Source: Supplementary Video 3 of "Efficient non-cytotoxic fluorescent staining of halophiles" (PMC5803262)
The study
The authors test whether MitoTracker dyes, positively charged dyes made to label mitochondria in eukaryotic cells, can be used on living halophilic archaea and bacteria in their own high-salt growth medium, and use them to look at cell form in the archaeon Halobacterium salinarum.

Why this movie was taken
It is part of the description of cell morphology in H. salinarum (strain S9). The culture was kept for a long time (15 days) in stationary phase without dilution, then stained with MitoTracker Orange CMTMRos and filmed live in growth medium by fluorescence microscopy. No spheroplast-forming (EDTA) treatment is described for this sample. There is one panel and one channel: the yellow-green display colour is the dye signal, and the background is dark. Scale bar 20 µm. The printed clock runs from 00:00 to 06:38; its unit is not stated but is probably minutes:seconds, about 2 s per distinct frame.

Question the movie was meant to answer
What shapes and lengths do the cells in such a culture have, and how does each kind of cell behave over time in the medium?

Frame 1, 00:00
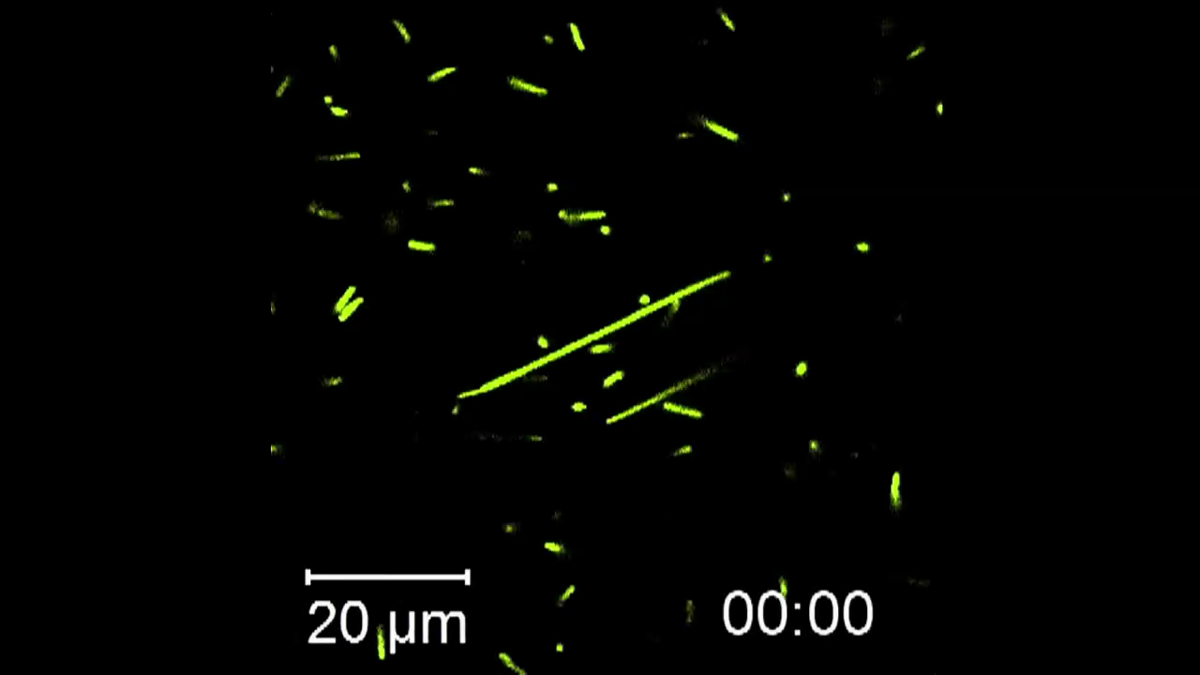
This is a live population of *Halobacterium salinarum*, an archaeon whose envelope is a membrane under a glycoprotein S-layer, with no peptidoglycan wall. From other work, the cells balance the brine with molar internal potassium, keep the membrane inside-negative through respiration or light-driven bacteriorhodopsin, and swim with rotating archaella. MitoTracker Orange is a cation, so that potential should draw it in, and its chloromethyl group can then bind thiols and hold it there. The signal therefore suggests that cells were energised when stained, but doesn't measure their present potential. The movie asks which forms persist after 15 days in stationary phase, and which of them swim, drift or stay put.

The population is already strongly mixed in length. Most cells are straight rods of roughly 2–5 µm, while one filament spans about 37 µm and a second shows about 19 µm before fading, probably because it tilts out of the focal plane. The long filament is stained along its whole length with no evident septa, so it probably elongated without dividing, although a chain with unresolved junctions remains possible. Its narrower tip could be a taper or an attached cell. The compact bodies of 1–1.5 µm may be rounded cells, or rods seen end-on. A single frame cannot show which cells are motile.

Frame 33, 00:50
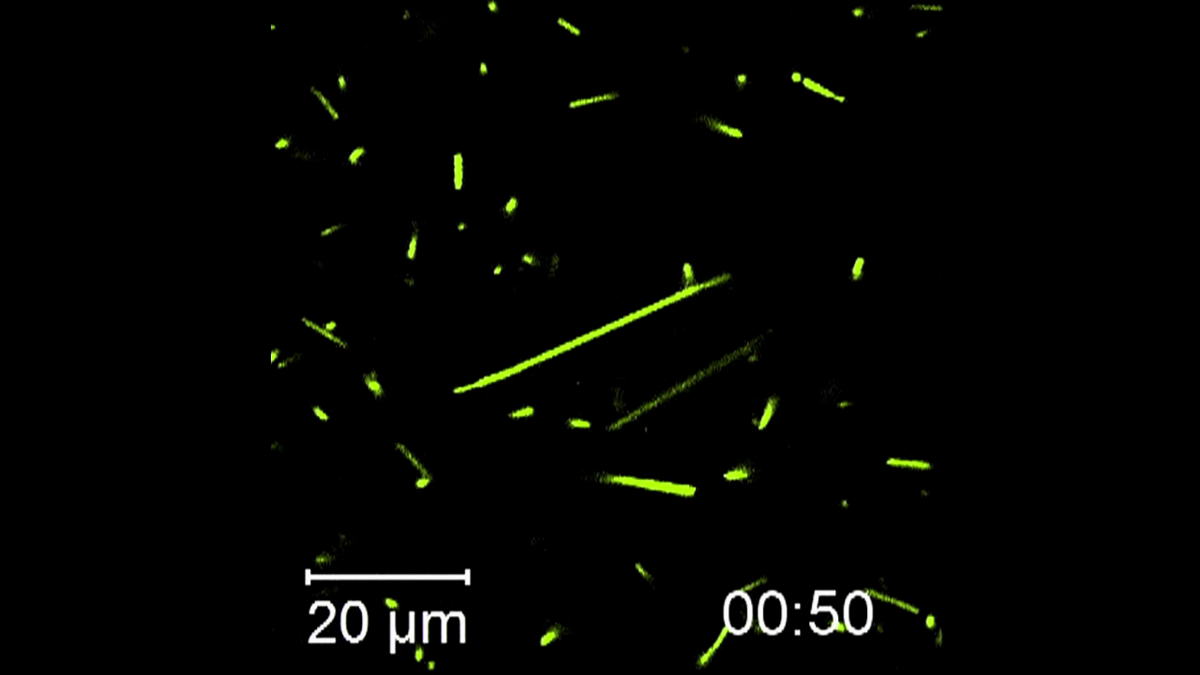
The population is now separating by mobility. Short cells keep changing places and focus; those that stay in view mostly shift no more than 2 µm in 2 s, and their mean drift is about 0.1 µm/s, so there is no strong bulk flow. By my estimate, Brownian motion alone would move a 3 µm rod about 1 µm in 2 s. In other work *H. salinarum* swims at about 2.9 µm/s (PMC11239922), so fast swimmers are probably a minority here, although any that leave focus go uncounted. Length alone does not decide mobility: a cell of about 12 µm appears below the filaments by 00:50, while one short rod above them keeps its place, probably held at one end.

The 37 µm filament stays put and turns only about 2°, while a short rod lingers beside its far end from 00:18. Its narrow tip persists, favouring a true taper or a firmly joined cell. Near that tip, a cell about 13 µm long shows from 00:20 to 00:36 and narrows abruptly into a thinner, bent stretch. Two cells joined end to end, or overlapping, would explain this better than one smooth rod.

The second filament fades and brightens again in place, so it is tilting through focus rather than losing dye. About 23 µm is now visible, so the earlier 19 µm was an underestimate. No growth or division is evident.

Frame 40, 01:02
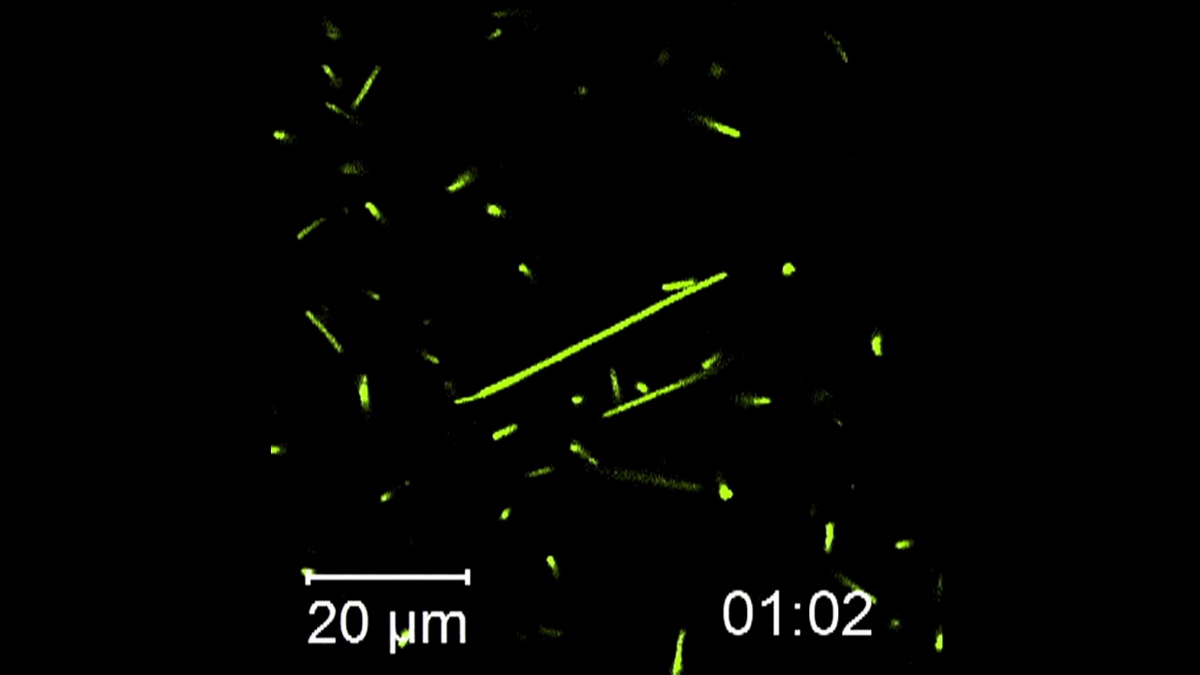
Some short cells now appear to be held against the filaments, turning about one end instead of drifting off. Beside one end of the 37 µm filament, the rod that arrived at 00:18 shrinks to an end-on spot, reappears upright, then swings down until about 4 µm of it lies almost along the filament. In 44 s it has stayed against the filament while shifting only 2–3 µm along it; by my estimate a free rod would typically diffuse about 5 µm in that time. Two others stay by the second filament, one near each end, changing tilt and brightness. Pili are plausible tethers: in strain R1 they, rather than archaella, are crucial for surface adhesion (PMC4292770). S-layer contact or attachment to the glass alongside is also possible, and Brownian motion could drive the swing.

The long filament keeps its length and turns only 2–3°. The second turns roughly 7° as its near end sharpens and its far end fades, so it is less restrained. The 12 µm cell wobbles in place, then dims along its length as it leaves focus, so its earlier appearance may have been movement in depth rather than swimming. Other short cells keep exchanging places.

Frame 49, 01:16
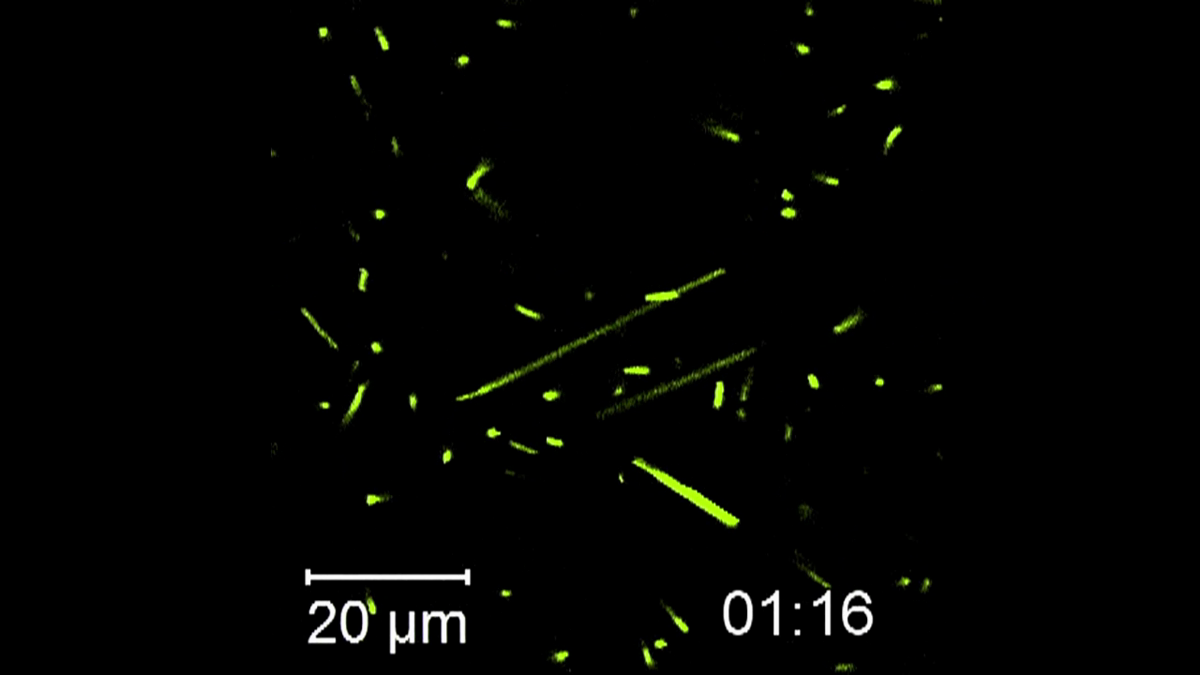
The roughly 12 µm cell below the filaments turns back into focus as a stiff rod, shifting as it turns. Its lower end sharpens first and advances about 4 µm between 01:06 and 01:16, brightness spreads along the cell, and by 01:16 the whole cell lies level, having turned about 20°. Its visible length is now about 15 µm, so the 12 µm figure was foreshortened. No end stays fixed, so slow drift with thermal rotation, or weak swimming, fits better than a hinge at one end.

The 37 µm filament dims along its length but does not turn, and the second also dims while keeping at least 21 µm visible. Small depth changes explain this better than dye loss.

The rod on the long filament shrinks to an end-on spot, then lies across it again, having slid about 3 µm along it. After almost a minute this is more than a passing contact, but the hold lets it slide and swing. The neighbours of the second filament no longer lie against it, so I should weaken that claim: their contact was probably transient. A 6–7 µm cell far from the filaments also holds its place, so restraint is not limited to the longest forms.

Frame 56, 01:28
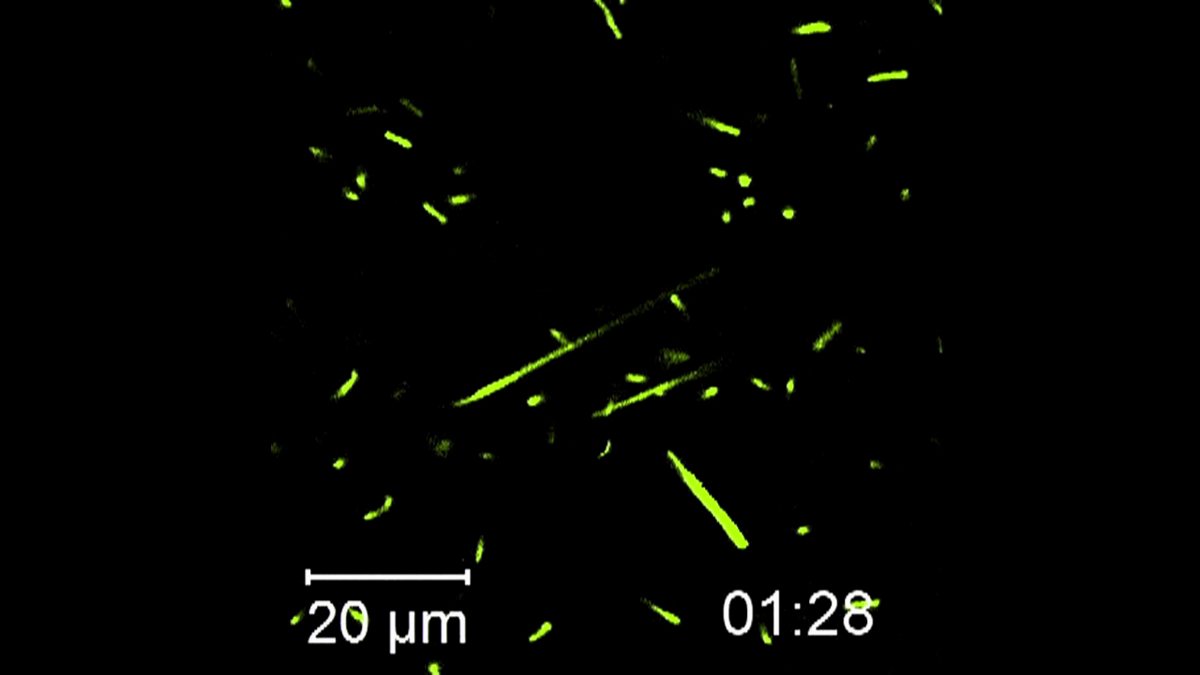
The 15 µm cell moves as a whole: both ends travel 3–4 µm. It first slides partly along its axis, then turns steeper by 01:26, ending about 20° from its start with a slight swing back. Slow drift plus thermal rotation could explain this; a loose tether or weak swimming remains possible. Its length is unchanged, and its apparent width rises and falls within seconds, more like changing focus than swelling.

The 37 µm filament keeps its line while its far half fades and its near end stays sharp, so it is probably tilting. The rod near its far end turns gradually away from it, with its upper end still close to the filament, strengthening the case for one-end tethering. Another short rod now meets the filament's middle, perhaps only briefly.

One compact body far from the filaments stays put while neighbours exchange places, so short forms can be restrained too, perhaps as a rod standing on end.

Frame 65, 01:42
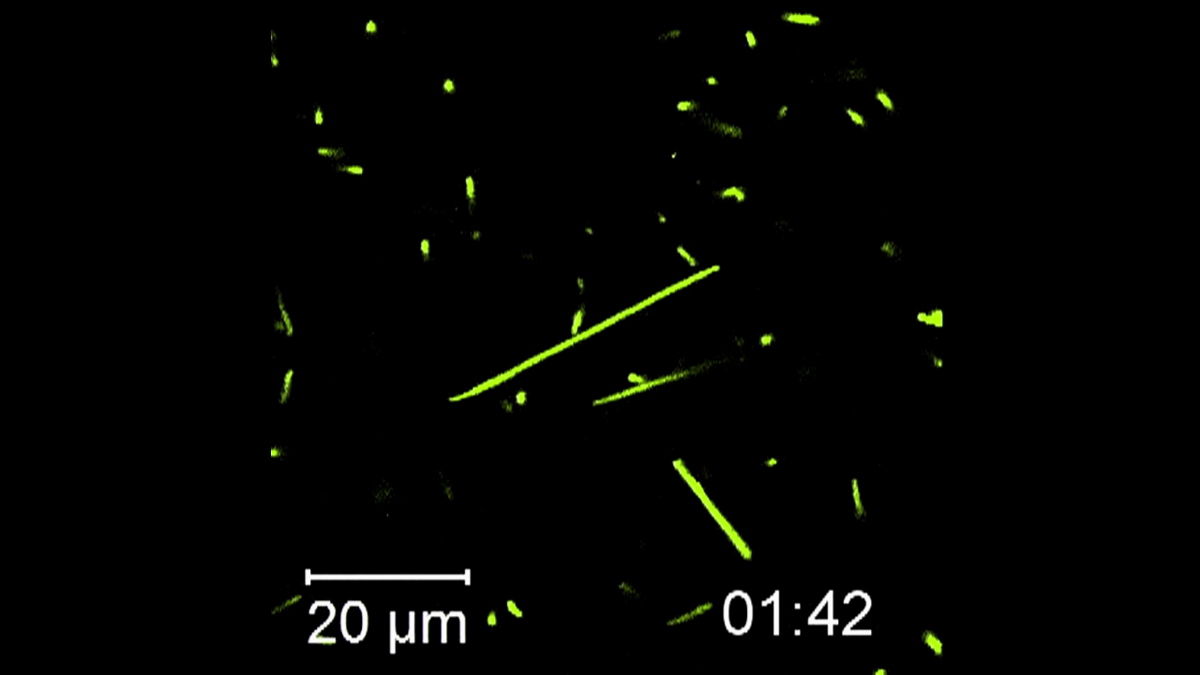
The 37 µm filament tips through the focal plane and comes back level: its far half almost vanishes by 01:32, brightens from 01:36, and by 01:42 the whole length is sharp and evenly stained. The dye was therefore retained, and no gap or septum is evident, which favours one undivided cell, although this dye cannot exclude fine junctions.

The 15 µm cell rocks rather than travels, steepening by about 13° until 01:38, then swinging back about 11° in 4 s with little net displacement. Thermal rotation could produce this unaided. Because rotational drag rises roughly with length cubed, the longer filament's near-constant heading over these few seconds can neither prove nor exclude contact with the glass.

A short rod at the filament's middle keeps its lower end at one site from 01:36 while swinging more upright, probably tethered. The far-end rod leaves soon after 01:30, having stayed beside the filament for about 70 s. That is longer than free diffusion would readily allow, so it was probably held, but reversibly.

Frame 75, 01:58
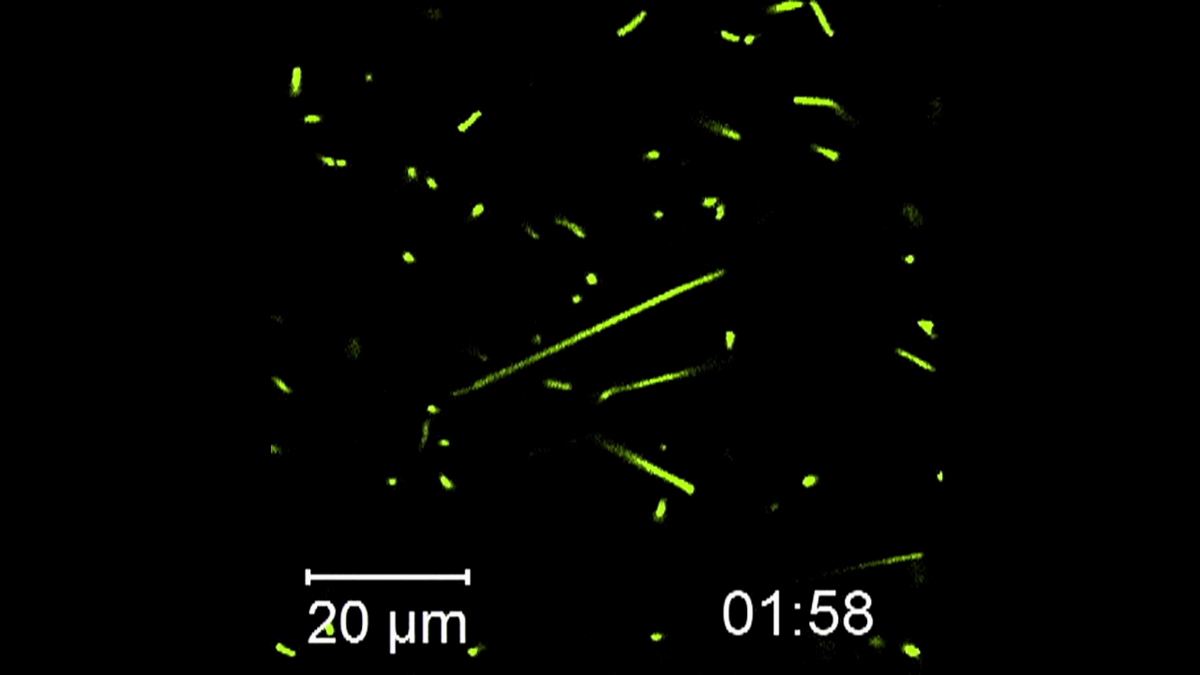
The roughly 15 µm cell is now travelling, so it is neither tethered nor merely rocking. Its centre moves about 10 µm in 16 s toward the second filament, mostly along its own axis, while it swings back and forth to end about 20° shallower. By my estimate, diffusion alone would carry a rod this long only 1–2 µm, and neither longer filament moves with it, which argues against broad bulk flow. Slow archaellum-driven swimming, near 0.6 µm/s, is therefore likely, though local drift remains possible. Elongation need not abolish motility. Its trailing end stays sharp while its leading end fades out of focus.

The 37 µm filament turns only about 2° and now dims at its near end. The rod at its middle lifts off within seconds, so I withdraw the tether claim there. A short rod crosses the second filament's near end from 01:50 to 01:54; the kink there by 01:58 is probably that rod rather than bending. Another elongated cell, at least 13 µm, comes into focus farther away, so long forms are not rare.

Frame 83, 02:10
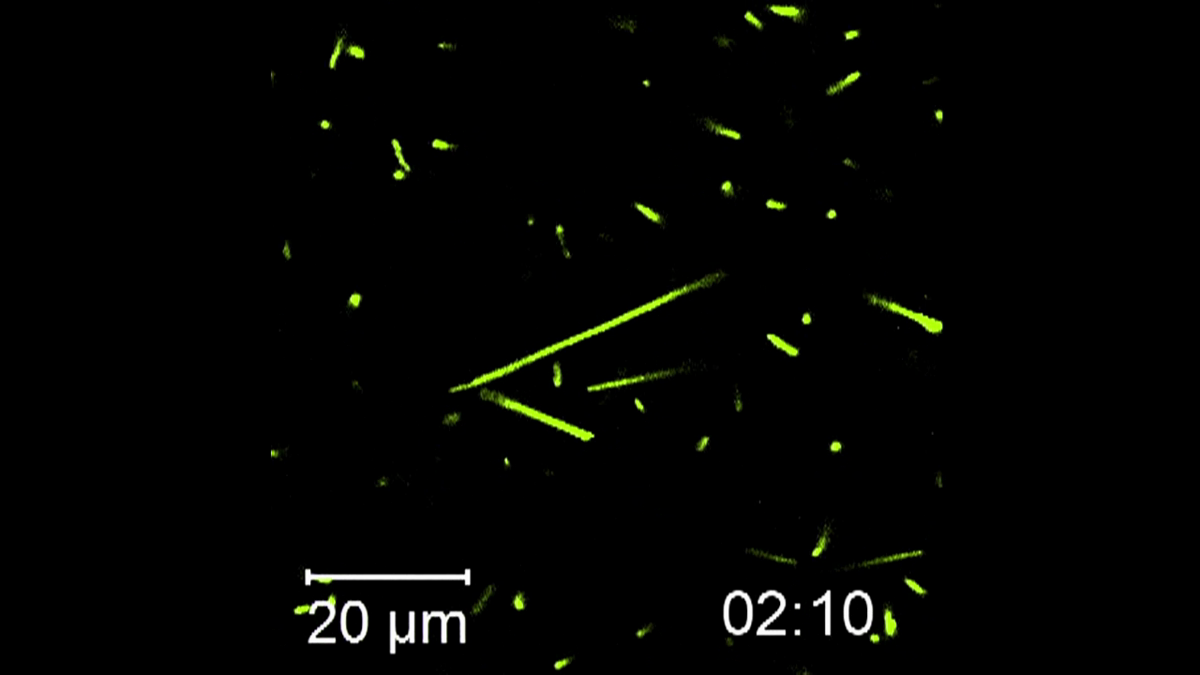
The roughly 15 µm cell keeps travelling and speeds up, which strengthens the case for swimming. It covers about 14 µm in 12 s, passing the second filament's near end to reach the narrow tip of the 37 µm filament. That is about 1.2 µm/s, twice the earlier average, in steps of roughly 0.9–1.6 µm/s close to its long axis, with its heading only about 7° shallower. Archaella rotating at a pole would produce this kind of axial travel, although the dye doesn't reveal them. Its stiff shape and length are unchanged.

Its neighbours argue against a current: short cells across the field drift by less than 0.1 µm/s on average, and a short rod between the two filaments swings through more than a right angle yet stays within 2–3 µm, as thermal motion or a loose tether would allow. So here a long cell travels while a shorter one doesn't.

A second elongated cell, roughly 10 µm, tips into focus at the far side of the field from 02:06. The second filament's near end is straight again once the small rod leaves, confirming that the kink was an overlap. The 37 µm filament holds its place and turns only 1–2°.

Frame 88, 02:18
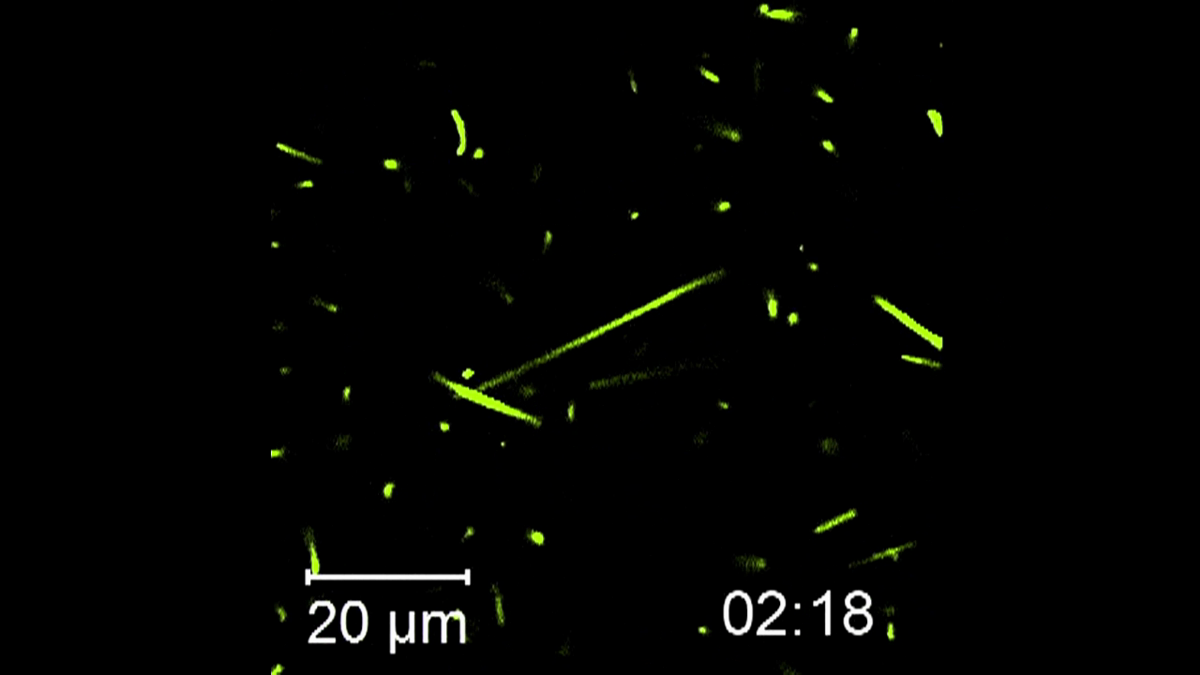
The roughly 15 µm cell keeps moving lead-end first and crosses the narrow tip of the 37 µm filament. It covers about 6.5 µm in 8 s, with its heading within a few degrees. The pace falls from about 1 µm/s in the first 2 s to nearer 0.7 µm/s. Proximity to the filament or fluctuating archaellar thrust could slow it, but measurement error is too large to choose. Its sharpest part shifts from trailing to leading end, then to mid-cell, so it rocks in depth while travelling.

The long filament turns no more than 2°, and neither cell is deflected, so they probably pass at different depths without firm contact. Its near half dims, as in earlier tilting.

The short rod between the filaments meets the long one until 02:14 and then is lost, so a lasting tether there is unlikely. The second filament fades in place. A roughly 10 µm cell farther away swings over 20° and partly back without travelling: similar elongated forms differ in mobility.

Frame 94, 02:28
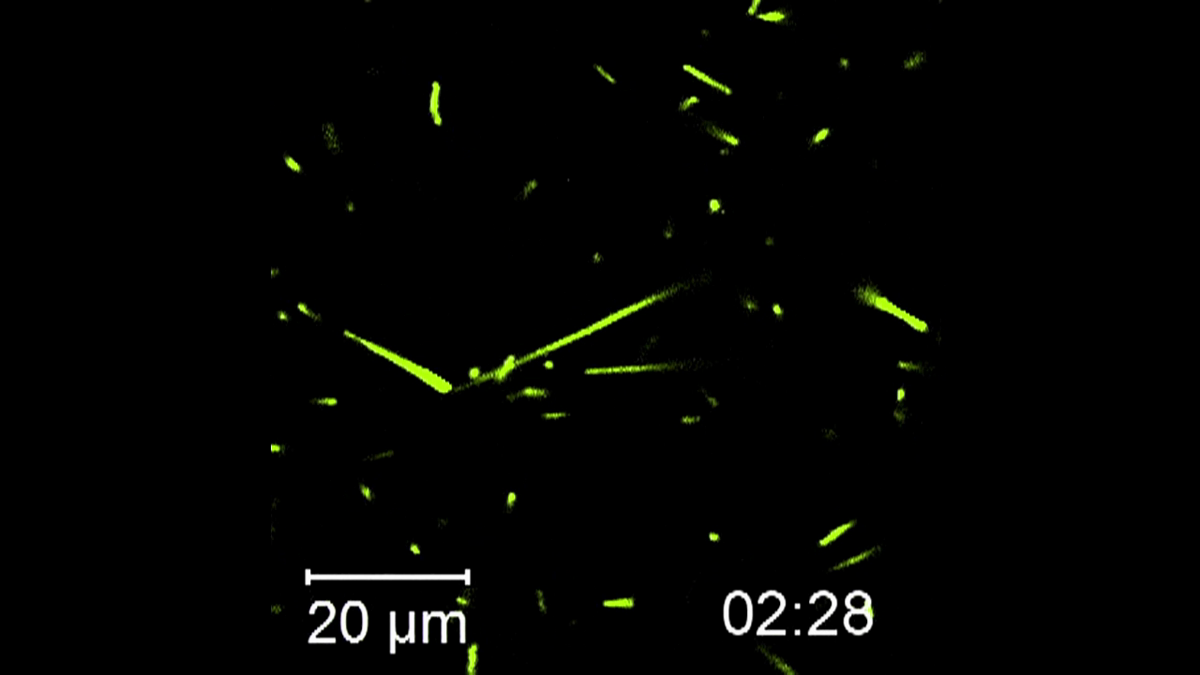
The roughly 15 µm cell clears the narrow tip of the 37 µm filament and swims on, covering about 12 µm in 10 s. Steps of 1.1–1.4 µm/s lie close to its long axis, so its earlier slowing was temporary, and its heading steepens by only about 3°. It has now travelled some 40 µm since 01:42 without reversing, which diffusion can't explain. From other work, ATP hydrolysis drives the archaellum (PMC6534597); if archaella propel this cell, it still has ATP to spend, something the retained dye cannot show.

A short rod meets its trailing end at 02:24, then is left behind and apparently drifts onto the filament by 02:28, so the swimmer neither tows it nor rides a shared current. The 37 µm filament isn't pulled along and turns only about 2° as its far end fades, supporting passage without firm attachment. The second filament turns about 6° as its near half regains focus. Farther away, a 10 µm cell rocks in depth without sustained travel.

